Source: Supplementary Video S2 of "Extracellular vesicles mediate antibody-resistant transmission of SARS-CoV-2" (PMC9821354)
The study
The authors express the SARS-CoV-2 envelope protein (2-E), which they had earlier reported to form a cation channel, in cultured cells, and separately infect cells with the virus. They examine what happens to the cells by light and electron microscopy and biochemical assays.

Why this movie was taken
It is part of the live-imaging description of what 2-E expression does to cells. Vero E6 cells (monkey kidney epithelial line) were transiently transfected with a plasmid for 2-E carrying a C-terminal mCherry tag; no virus is present. Red is 2-E-mCherry; grey is the bright-field image. Single panel, overlay of the two, Leica SP8 STED confocal system, 100x oil objective. The printed clock runs from 10:07:16 to 12:07:33, about 2 h over 242 frames, so about 30 s per frame. It is a time of day; the exact time after transfection is not stated for this movie (the methods say observation began after 10 h of transfection). Scale bar 10 µm.

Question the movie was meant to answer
How do the shape and surface of cells expressing 2-E change over time, and where is the tagged protein seen as they do?

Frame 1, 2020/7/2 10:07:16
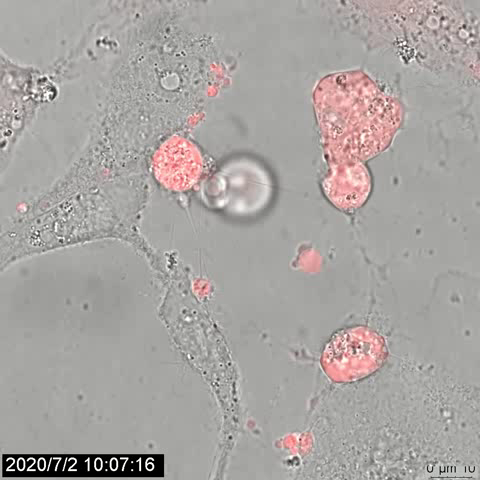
Vero E6 cells are epithelial cells that normally lie flat, held out by adhesions and a cortical actin network that keeps the membrane attached and balances internal pressure. Into some of them the experiment introduces 2-E, a small membrane-spanning viral protein. In other studies coronavirus E protein sits mainly in ER–Golgi membranes and assembles into ion-conducting pores. A cation leak could upset ion balance, organelle pH, volume and survival, so the test is whether expressing cells change shape and surface without any virus.

The system is already well advanced. Strong expressers have lost their spread form: one is a sphere about 12 µm across, another a compact oval, and a third is pinched into a larger body and a rounded lobe. Thin strands beside them are probably retraction fibres left as they pulled in. Neighbours with little or no 2-E-mCherry remain broad and flat, which links rounding to expression but doesn't prove cause. Inside expressers the tag is widespread but uneven, with unlabelled vacuoles or granules, suggesting internal membranes rather than only the surface. Small 2-E-positive bodies lie apart from them, probably shed fragments from dying cells. Clear, nearly unlabelled spheres abut the round cell; they may be swollen blebs, but their origin predates filming.

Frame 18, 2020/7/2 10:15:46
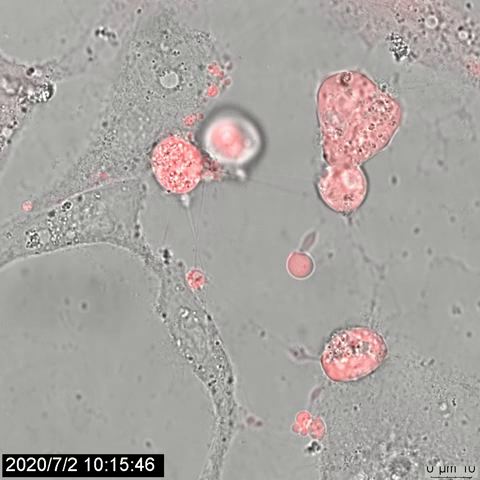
The large sphere beside the round expresser is itself full of 2-E-mCherry: when it drops into the confocal plane within the first 90 s, it shows fairly even label around several round, pale compartments. This corrects my earlier reading of it as nearly unlabelled; it mostly sits above the thin optical section. It shifts back and forth over several micrometres but stays near the cell, so it is probably a loosely tethered bleb or a detached, rounded cell body. The compartments could be swollen vacuoles, consistent with disturbed ion and water balance, though the movie doesn't measure this.

The isolated 2-E-positive body becomes a smooth sphere about 6 µm across while its faintly labelled side lobe lengthens into a spindle, as expected of a membrane with little cortical support. Its even signal is odd for a membrane protein, so unresolved membranes or freed mCherry are possible.

The attached expressers change little. The flat low expresser beside the oval cell is not still: debris stuck to its margin and the labelled clump beside it travel about 6 µm, the clump toward the oval expresser. That cell is probably withdrawing its edge and dragging attached material, so movement here isn't limited to strong expressers.

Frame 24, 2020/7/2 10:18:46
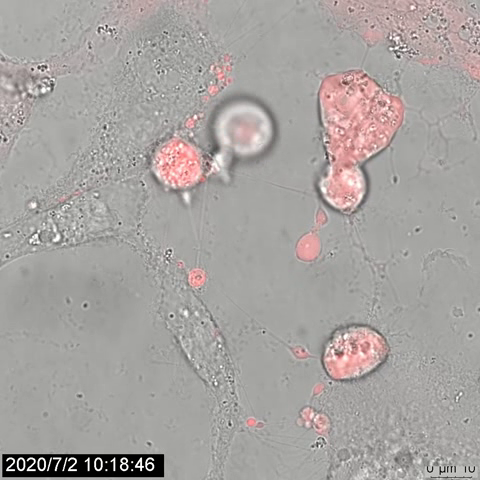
The small 2-E-positive body beside the pinched cell is still mechanically active. Over 3 min it moves about 4 to 5 µm toward that cell's rounded lobe, and its side lobe ends up close to it. The sphere draws out into a teardrop and the neck to the side lobe narrows. About 30 s before the end it puts out a small labelled bulge, which is gone by the next frame. Such rapid reversal resembles blebbing, in which actomyosin regrows under a bleb and pulls it back, so my earlier suggestion of little cortical support is weakened. Passive flow of contents remains possible, and no fusion or connection is visible.

The large sphere swings and finally rises out of the section, exposing a pale stalk toward the round expresser; this favours a tethered body. Near the oval expresser, a labelled swelling sits on a thin strand, so some bodies I called shed may be beads on retraction fibres. Their apparent brightening coincides with a focus shift, so it isn't evidence of protein delivery.

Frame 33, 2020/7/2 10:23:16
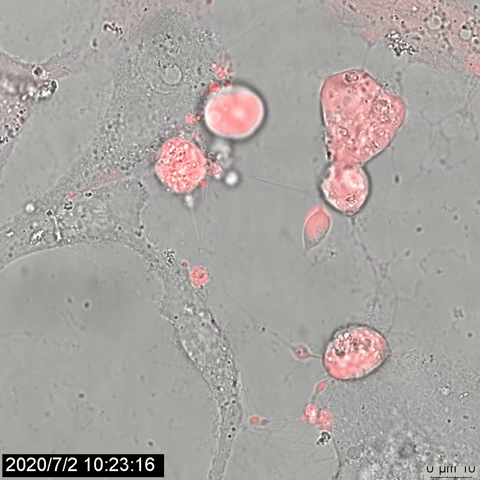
The small 2-E-positive body behaves as one compartment that shuttles its contents, which argues against the narrowing neck I noted earlier being a step toward pinching off. Over about two minutes the round lobe shrinks while the spindle-shaped lobe beside the pinched cell swells, until the two are nearly equal. The waist then disappears, leaving a single pointed body about 10 µm long, close against that cell's rounded lobe. In other systems, fragments with a contractile actomyosin cortex squeeze cytoplasm back and forth this way, so a cortex-driven pressure difference is likely here. The label fills both lobes as they exchange volume, consistent with fine internal membranes or freed mCherry. Contact with the neighbouring cell doesn't show fusion.

The large tethered sphere returns to focus, bulges near its stalk, becomes briefly angular and then oval. Its surface is probably deforming too, though its tilting contributes. The attached expressers hold their shapes, and low expressers stay spread: the rapid changes remain confined to these small or tethered bodies.

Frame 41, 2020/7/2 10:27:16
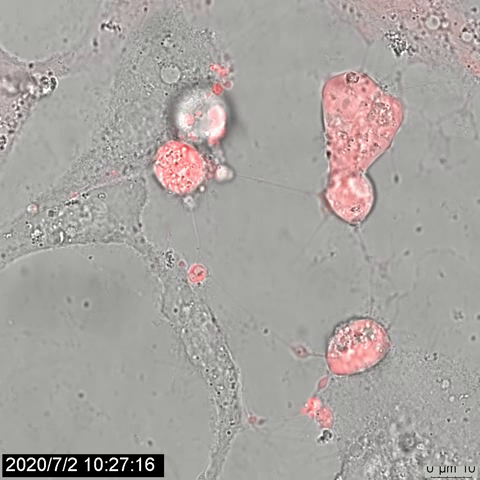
The small 2-E-positive body is drawn onto the pinched cell's rounded lobe within the first 30 s, so the last note's picture of a separate body held only briefly. It flattens into an angular sheet whose corners are pinned to thin strands, one running to the round expresser. Its concave edges imply tension between anchor points. The sheet then persists for about two and a half minutes, its exposed area falling only from about 30 to 23 µm², before dwindling to a sliver within the next minute.

That loss coincides with a sudden movement of the pinched cell: between 10:26:16 and the end of this interval its lobe slides about 2 to 3 µm toward the oval expresser, and the oval expresser shifts about 1 µm toward it. Strands run between them, so shortening or released tension in these fibres probably pulls the two cells together. The lobe advances over the sheet and becomes fuller and longer. It may take up the contents through a connection never resolved, but covering the sheet explains much of its disappearance without fusion.

The large tethered body shows two lobes, then alternates between rounded and elongated outlines, and its label fades mainly because it leaves the optical section. A small pale bleb on the round expresser shows weak label once it comes into focus. Distant low expressers don't move with this event.

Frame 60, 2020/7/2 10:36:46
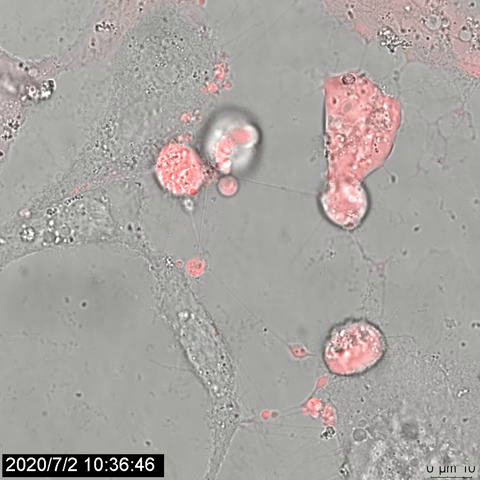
The large 2-E-positive body is still tethered and pivots around the round expresser on its stalk. It swings to the cell's side, back above it, then to the side again, several micrometres within minutes. Labelled beads appear along the stalk, so it may be a membrane tube or a chain of fragments. Its swings uncover labelled specks on the surface beneath, correcting my earlier reading: some signal I assigned to this body came from debris below.

The small bleb beside the round expresser becomes a smooth, roughly 5 µm sphere, evenly labelled when in focus, and persists. Blebs with an active cortex usually retract within a minute or two, so this one probably lacks effective cortical recovery. Its growth looks modest and may partly reflect focus.

The pinched cell completes its slide toward the oval expresser in the first minute, then holds that new position. The sliver is gone, and the lobe stays tapered to a strand that still anchors its tip; the slightly blunter look near the end comes with a focus change. The waist persists without separation. The round and oval expressers remain compact, and low expressers stay spread.

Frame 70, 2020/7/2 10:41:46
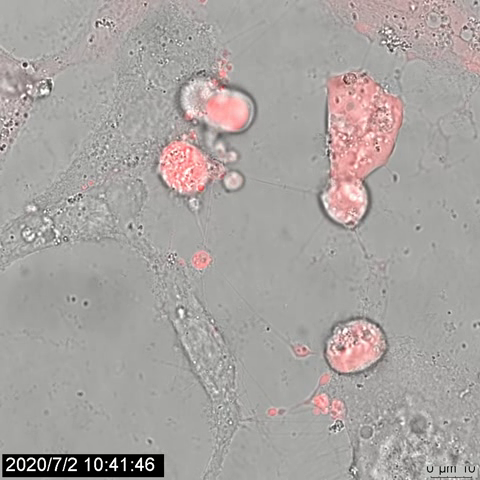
The large tethered body now looks more like a rounded cell or large cell fragment than a simple bleb, because it resolves into two different parts. For the first two to three minutes it is a smooth sphere about 12 µm across, filled with 2-E-mCherry around one or two clear, round compartments. A granular edge then appears on one side. Within another minute the body shows a smooth, strongly labelled lobe joined to a granular lobe with little visible label. In other cells, large blebs fill with fluid cytoplasm while coarse organelles stay behind, so the smooth lobe may be such a bleb. Contraction could have squeezed it out, but the body also tilts, which may simply have uncovered the granular lobe. Because that lobe may lie outside the optical section, its low signal doesn't prove that it lacks 2-E.

The beaded stalk still seems to hold the body near the round expresser. The small bleb beside that cell persists, and its fading accompanies a focus change, so it isn't evidence of leakage. The attached expressers hold their shapes, and low expressers stay spread.

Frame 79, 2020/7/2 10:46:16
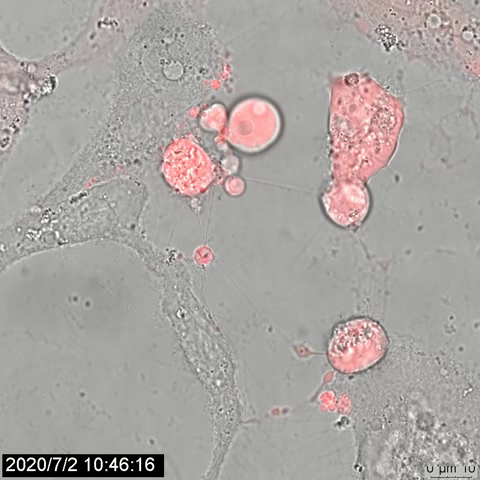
The large tethered body now looks like a cluster of unequal blebs or cell fragments, not one rounded cell. For about three minutes it rides mostly above the optical section. It then shows several lobes, and within the last minute it swings down into focus as a smooth 12 µm sphere beside a smaller labelled sphere. The large sphere is evenly filled with 2-E-mCherry around two clear compartments. No granular lobe is visible now, which weakens my reading of the body as a rounded cell, though that part could lie above the section.

Labelled beads join the cluster toward the round expresser, and an oval one about 4 µm across comes into view partway along. A strand beading into spheres is what membrane tension does where cortical support is weak, but hidden beads may simply have been uncovered.

The small bleb beside that cell has regained its label as focus returns, supporting my view that it had not leaked. The attached expressers hold their shapes, and low expressers stay spread.

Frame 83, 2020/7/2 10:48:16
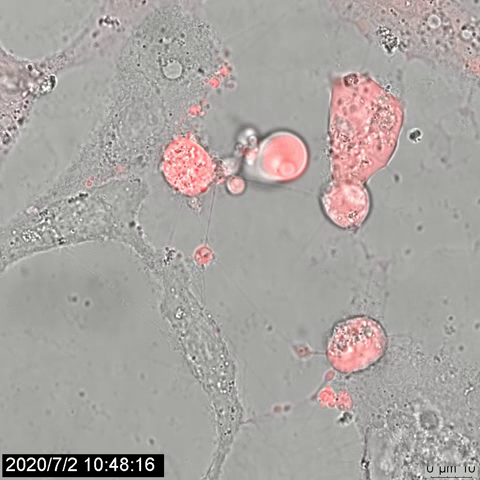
The large 2-E-positive sphere is being swung around passively on its stalk rather than crawling or actively blebbing. It first hovers above the round expresser, then swings about 10 µm toward the pinched cell within the last minute while staying linked by beads and small lobes. Flow in the medium is the likely driver, since a loose particle also drifts in beside the pinched cell.

The sphere keeps its 12 µm size while its clear compartments shift position, as expected if it rolls. They stay round and distinct, so they are probably membrane-bound vacuoles or enclosed fluid. The unlabelled crescents could be another lobe out of plane. At 10:47:46, though, label also spills outside the outline, suggesting the body moved between recording of the two signals, so the label hasn't redistributed.

Small granular lobes reappear beside the stalk, supporting a mixed cluster with coarse material still attached. The attached expressers hold their shapes, and low expressers stay spread.

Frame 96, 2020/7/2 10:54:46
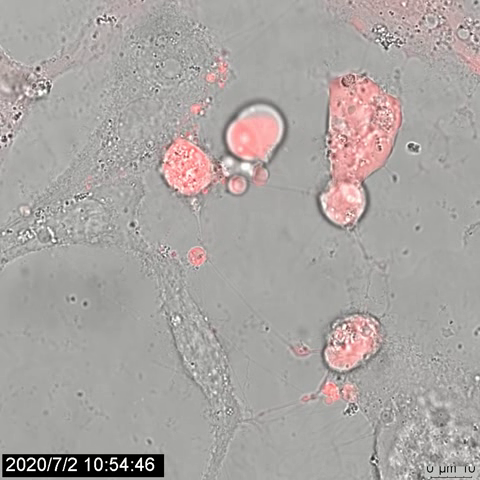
The large 2-E-positive body is still tethered and is carried around by passive pivoting, as before. It rises out of the section, passes beside the stalk, then swings to its opposite side in the last two minutes. This exposes at least three smaller labelled spheres, about 4 to 5 µm across, at the stalk's base, which strengthens the reading of a bleb or fragment cluster. The pale crescent on the large body may be an out-of-plane lobe or movement between recordings, so it doesn't show that 2-E has moved.

Near the oval expresser, the strand material is being gathered toward that cell. The labelled swelling closest to it, resting just outside its base at 10:48:16, shortens and is gone by 10:49:16 while the strand remains, so the cell has probably reeled it in or drawn it beneath itself. A pair of beads farther along then slides about 7 µm the same way, fastest between 10:48:46 and 10:50:16, and stops against the labelled clump. Strand shortening or membrane flow along it could do this; fusion with the cell isn't resolved.

The attached expressers keep their shapes. The low-expressing neighbour beside the oval one stays flat while debris on its edge moves back roughly 3 µm, leaving thin fibres visible outside it.

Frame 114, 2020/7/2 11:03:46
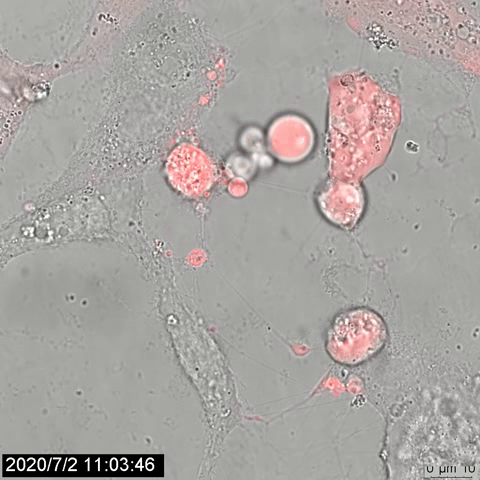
The large 2-E-positive body remains one member of a tethered cluster, carried around by passive pivoting. It passes above the stalk's base, then swings to the side facing the pinched cell by 11:03:46. The large sphere, about 11 to 12 µm across, keeps its size, and a second labelled sphere appears against it around 11:02, adding support for a bleb or fragment cluster. The paired outlines that come and go within 30 s probably include movement during recording. The neighbouring spheres look pale and blurred, probably because they ride above the optical section, so they haven't necessarily lost 2-E.

The oval expresser becomes slightly rounder over the last six minutes, its outline going from about 1.2 to 1.1 times as long as wide. It had a similar shape at 10:48, so this is more likely a small tilt or adjustment of tension than a lasting loss of adhesion. Its internal label stays uneven around unlabelled granules.

Beside it, the edge of the spread neighbour retreats another 2 to 3 µm, while a thin, unlabelled granular outline emerges nearby, perhaps a lamella or membrane remnant. On the strand near the spindle-shaped low expresser, a small bead already present at 10:54 becomes more strongly labelled as the strand kinks. It may have gathered material or come into focus; transfer into that cell isn't visible.

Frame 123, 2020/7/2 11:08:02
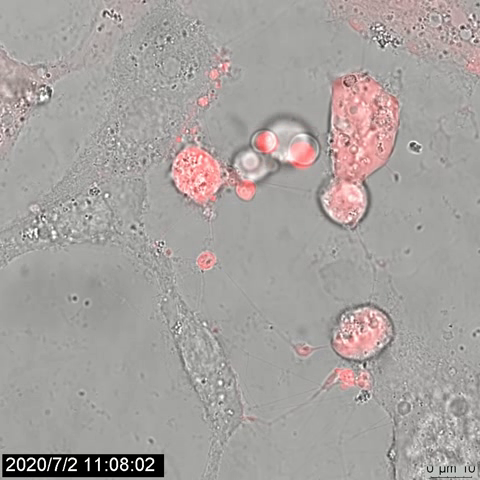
The bodies tethered to the round expresser still contain 2-E-mCherry. As the cluster tilts, neighbours that looked pale at 11:03:46 come into the optical section one after another, filled with label by 11:06:46, so their earlier paleness was not loss of 2-E.

The large sphere shows a second, broadly joined lobe at 11:07:16. By 11:08:02 its main part has risen out of the section, and two smooth spheres about 6 to 7 µm across lie in focus beneath it. One is probably that lobe seen from another angle. Fresh blebbing or fission is possible, but no neck is seen closing. The label is displaced from both outlines, as expected if they moved between the two recordings, so it needn't mean that 2-E is polarised within them.

The round expresser is drawn about 1 µm toward the pinched cell and its outline turns angular where strands attach, so fibres are still pulling on it. The pinched cell's lobe keeps a tapered tip on its anchoring strand, at most slightly blunter, and its waist persists. The oval expresser stays rounded. The spread neighbour's edge keeps retreating at about its earlier pace, a little over 1 µm after allowing for movement of the whole field.

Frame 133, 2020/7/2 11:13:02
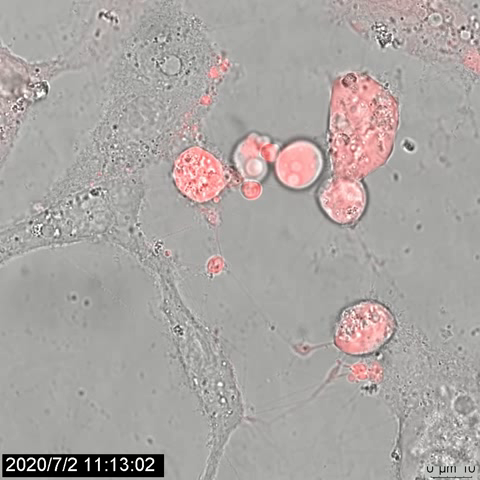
The cluster beside the round expresser is a tethered chain of separate, 2-E-filled membrane spheres. The large sphere is back in focus by 11:10:32, about 11 to 12 µm across, with the smaller spheres still distinct beside it, so neither of those seen at 11:08:02 had formed by its division. It looks two-lobed again at 11:12:02 but is a single sphere a minute later; the lobe I described at 11:07:16 may therefore have been overlap or motion during recording. The sphere nearest the stalk holds a large clear compartment, with label around it as it tilts into focus, consistent with a swollen vacuole. Its contents are not identified.

The round expresser is briefly pulled into corners at its top and base, in line with strands, around 11:10 and then eases. The pinched cell's lobe loses most of its remaining point and becomes nearly spherical, probably as tension relaxes after an anchor weakens; the waist remains. The labelled beads below the oval expresser shift about 3 µm toward the retreating spread neighbour, whose edge moves back by a similar amount, so that cell is probably pulling them. The oval expresser becomes slightly more oval again, so tilt may explain part of its earlier rounding.

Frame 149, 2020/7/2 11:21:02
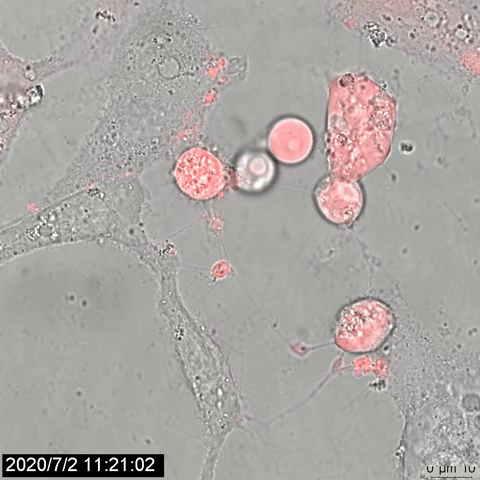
The small 2-E-filled spheres beside the round expresser coalesce into the vacuolated body on the stalk, and the cluster simplifies to two bodies. The bleb that had stood apart since about 10:30 becomes oval, and by 11:13:32 one smooth outline encloses it with the stalk body. It shrinks to a bump and has no separate outline by 11:15:32. An upper sphere loses its boundary with the stalk body over the same two minutes. Afterwards that body is about 9 µm across, up from about 8 µm, roughly what the added volumes predict. Membrane fusion would do this, as would widening of hidden necks between connected blebs; partial overlap isn't fully excluded. Smooth membranes that round up together suggest tension without much restraint from a cortex.

The bodies still pivot until 11:15:32, and the large sphere again looks two-lobed, which fits motion or overlap. By 11:17:02 it is one smooth 2-E-filled sphere that barely moves afterwards. The stalk body's label fades only as it leaves the optical section, so it hasn't leaked.

The spread neighbour beside the oval expresser withdraws about 2 µm more, probably pulling the nearby labelled beads through attached fibres. An unlabelled, folded membrane appears at the upper flat cell's edge, perhaps a ruffle. The attached expressers stay compact.

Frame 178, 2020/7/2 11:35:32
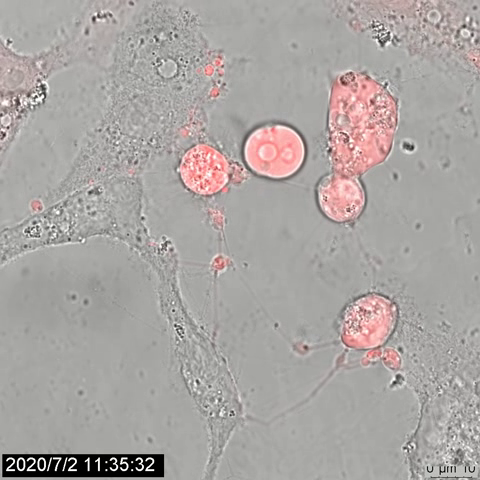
The two remaining 2-E-positive bodies beside the round expresser become one. Until 11:26:02 they are separate spheres, about 11 and 9 µm across. From 11:26:32 the larger body's label spreads toward the stalk body; it draws into a teardrop at 11:27:32, and by 11:28:02 they form a broad mass with a pale granular end. By 11:30:32 this is a single smooth oval, which settles to about 15 by 13 µm. Label fills it around two main clear compartments, and no dividing boundary is visible. Its size roughly matches their combined volume, so it's probably a merger rather than swelling. It follows the smaller spheres' loss of separate outlines around 11:15, so the cluster is coalescing stepwise. Membrane fusion could do this, but so could a hidden neck opening between lobes of one body; surface tension would then favour one rounded shape. Complete overlap is less likely.

The compartments stay distinct, suggesting intact inner membranes. The spread neighbour's edge retreats about 5 µm, and the labelled beads below the oval expresser shift about 4 µm with it, one becoming a smooth oval about 4 µm across. The membrane fold at the upper flat cell's edge subsides by 11:23:32 and a thin one is visible again at 11:35:32, which favours a ruffle over debris. The attached expressers keep their shapes.

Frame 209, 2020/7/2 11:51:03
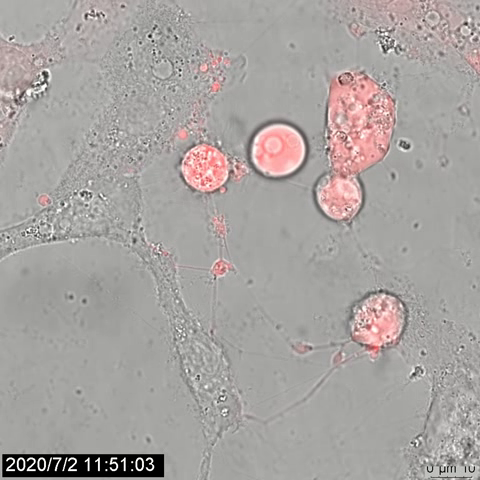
The merged 2-E-positive body beside the round expresser finishes relaxing. It goes from a 14 by 12 µm oval to a near-sphere about 13 µm across, mostly within the first few minutes, and doesn't divide again. This supports a true merger, with membrane tension pulling the combined volume into one rounded shape. Its clear compartments change position and sharpness, probably as it rotates through the section, so their number can't be followed.

The oval expresser slowly rounds up and moves about 2 µm toward its spread neighbour, while that cell's edge and nearby debris retreat in the same direction. The pinched cell hardly shifts, so this isn't field drift. The neighbour is probably pulling it through remaining attachments as its own adhesions weaken. The labelled beads below it shrink from view to one bright spot at its base; the cell may have covered, reeled in or absorbed them.

A pale fold is again visible at the upper flat cell's edge, which makes a ruffle more plausible than debris. The pinched cell keeps its waist.

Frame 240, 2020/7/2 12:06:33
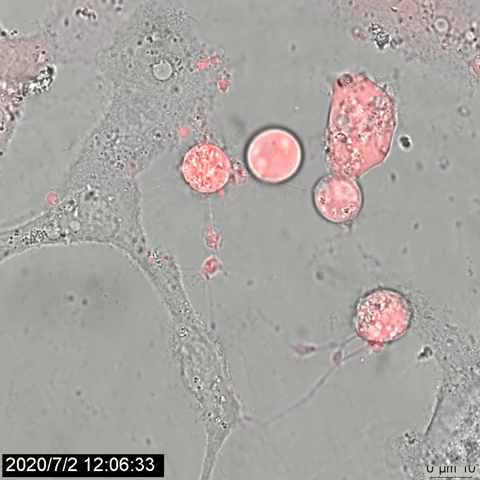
The low-expressing neighbour beside the oval cell shows that it is alive and motile: from about 11:56 its withdrawn edge throws out a thin, unlabelled, ruffled sheet that spreads over roughly 15 µm by 12:01, then thins and largely fades by 12:06. Such a sheet is probably an actin-driven lamella that fails to gain firm adhesion. The main edge doesn't re-advance: debris near it moves another 5 to 6 µm away, and the oval expresser, already nearly round, shifts about 2 µm the same way, supporting continued pulling on remaining attachments.

The merged 2-E-positive body stays a smooth sphere about 13 µm across, with no division or fresh blebbing. One compartment passes sharply through focus around 12:01 to 12:04 and looks darker than its surroundings, then blurs again. Its sharp edge suggests an intact membrane, as expected of a swollen vacuole. Substantial 2-E-mCherry signal still lies over it, so whether its contents exclude the protein is undecided; label above or below may contribute.

Below the round expresser, the two labelled strand beads approach each other, from about 10 to 7 µm apart, while the lower one moves toward the spindle cell. Strand tension probably drives this; no bead merger or transfer is visible. The pinched cell keeps its waist.

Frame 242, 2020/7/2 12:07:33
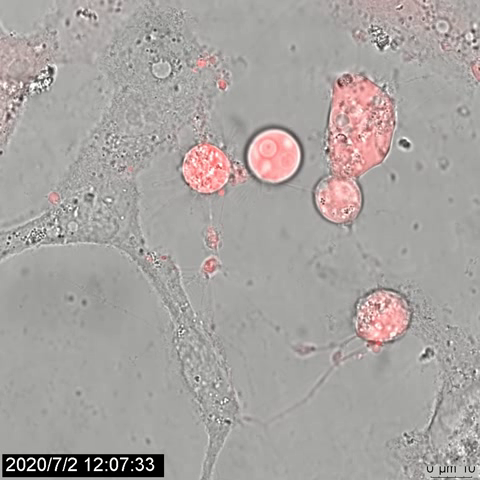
The 2-E-positive cells and bodies mostly end the movie intact and compact, with little change in this last minute. In the merged sphere, a round compartment about 4 µm across sharpens and shows a small central granule, while the outer surface stays smooth. It probably turned or drifted into focus. Label overlies it about as strongly as its surroundings, so I can't say whether the compartment excludes 2-E-mCherry; signal from above or below could explain this.

A small, blurred labelled spot beside the round expresser disappears within 30 s, leaving a faint, smooth, pale patch in the same place. Since nothing nearby changes focus, rupture of a vesicle with loss of soluble label is a reasonable explanation, though the spot may simply have moved.

Over two hours, 2-E-mCherry stays throughout compact cells and their blebs or fragments rather than confined to the surface. Rounding, retained fibres and persistent smooth bodies that coalesce fit failing adhesion and cortical support. Low expressers remain flat, but one withdrew its edge by about 40 µm and ruffled, so some pulling on the expressers comes from a motile neighbour. Without a tag-only control or ion measurements, the movie doesn't prove that channel activity is the cause.

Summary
Vero E6 cells stay flat through adhesions and a cortex that holds the membrane against internal pressure. Strong 2-E-mCherry expressers had already lost that form at 10:07, standing compact with thin, probable retraction fibres, while low expressers stayed flat. One of these wasn't still: debris at its margin beside the oval expresser travelled about 40 µm as its edge withdrew over the movie, dragging labelled beads, and it threw out a ruffled sheet around 11:56 to 12:05. Between 10:18 and 10:27 a small labelled body shuttled its contents between two lobes and flattened against the pinched cell's lobe. It was lost within about 90 s as that lobe slid 3 to 4 µm over it, toward the oval expresser. A cluster of labelled spheres pivoted passively on a stalk beside the round expresser until about 11:15. It then coalesced stepwise: small spheres joined the stalk body at 11:13 to 11:15, and the two remaining bodies became one at 11:26 to 11:30, relaxing into a smooth 13 µm sphere. The oval expresser rounded modestly and shifted with its retreating neighbour, probably pulled through remaining attachments. Failing adhesion and weak cortical support would explain much of this; neither was measured.

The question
The movie answers this partly. Expressers are rounded, oval or pinched, and some become rounder (oval cell: 10:57 against 12:06; pinched lobe: 10:27 against 11:21). Smooth spheres persist beside them and merge (11:13 against 11:17; 11:21 against 12:07). 2-E-mCherry is spread unevenly through the cell bodies, consistent with internal membranes, and also fills the spheres and strand beads. It isn't confined to the surface, and no redistribution is convincing, because focus and motion alter the signal. Initial rounding and the birth of the spheres precede filming. In earlier work from other experiments, 2-E expression killed Vero E6 cells and a mutation lowering channel activity attenuated death (PMC8190750). This movie has no organelle marker, mCherry-only control or channel mutant, so neither the exact membrane nor causation by 2-E is established here.

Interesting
First, labelled bodies merge in steps while inner compartments persist (11:13 to 11:51). This could be membrane fusion or reopening of hidden necks. I'm fairly sure of the last merger, less sure of the small ones and of the mechanism. Rapid z-stacks with a membrane dye, and photobleaching one body beforehand, would separate them.

Second, the spheres carry smooth, even label, whereas attached cells look mottled (11:21, 12:07), and one labelled spot vanished within 30 s, leaving a pale patch (12:06 to 12:07). Freed mCherry in the lumen would explain both; fine vesicles or fragmented ER could explain the even label. The contrast is clear; the cause is uncertain. Blotting for free mCherry, ER and Golgi markers, photobleaching recovery and electron microscopy of the same spheres would test it.

Third, labelled beads travel along strands, and one beside the oval expresser disappears at its base (10:48 to 10:49). Swellings on retraction fibres are known in migrating cells, where membrane tension can start them and tetraspanin stabilises them (PMC9950420). These beads may be similar, or debris being reeled in. Movement is clear; identity and uptake are tentative. Tetraspanin and actin reporters, and differently labelled neighbouring cells, would test them.

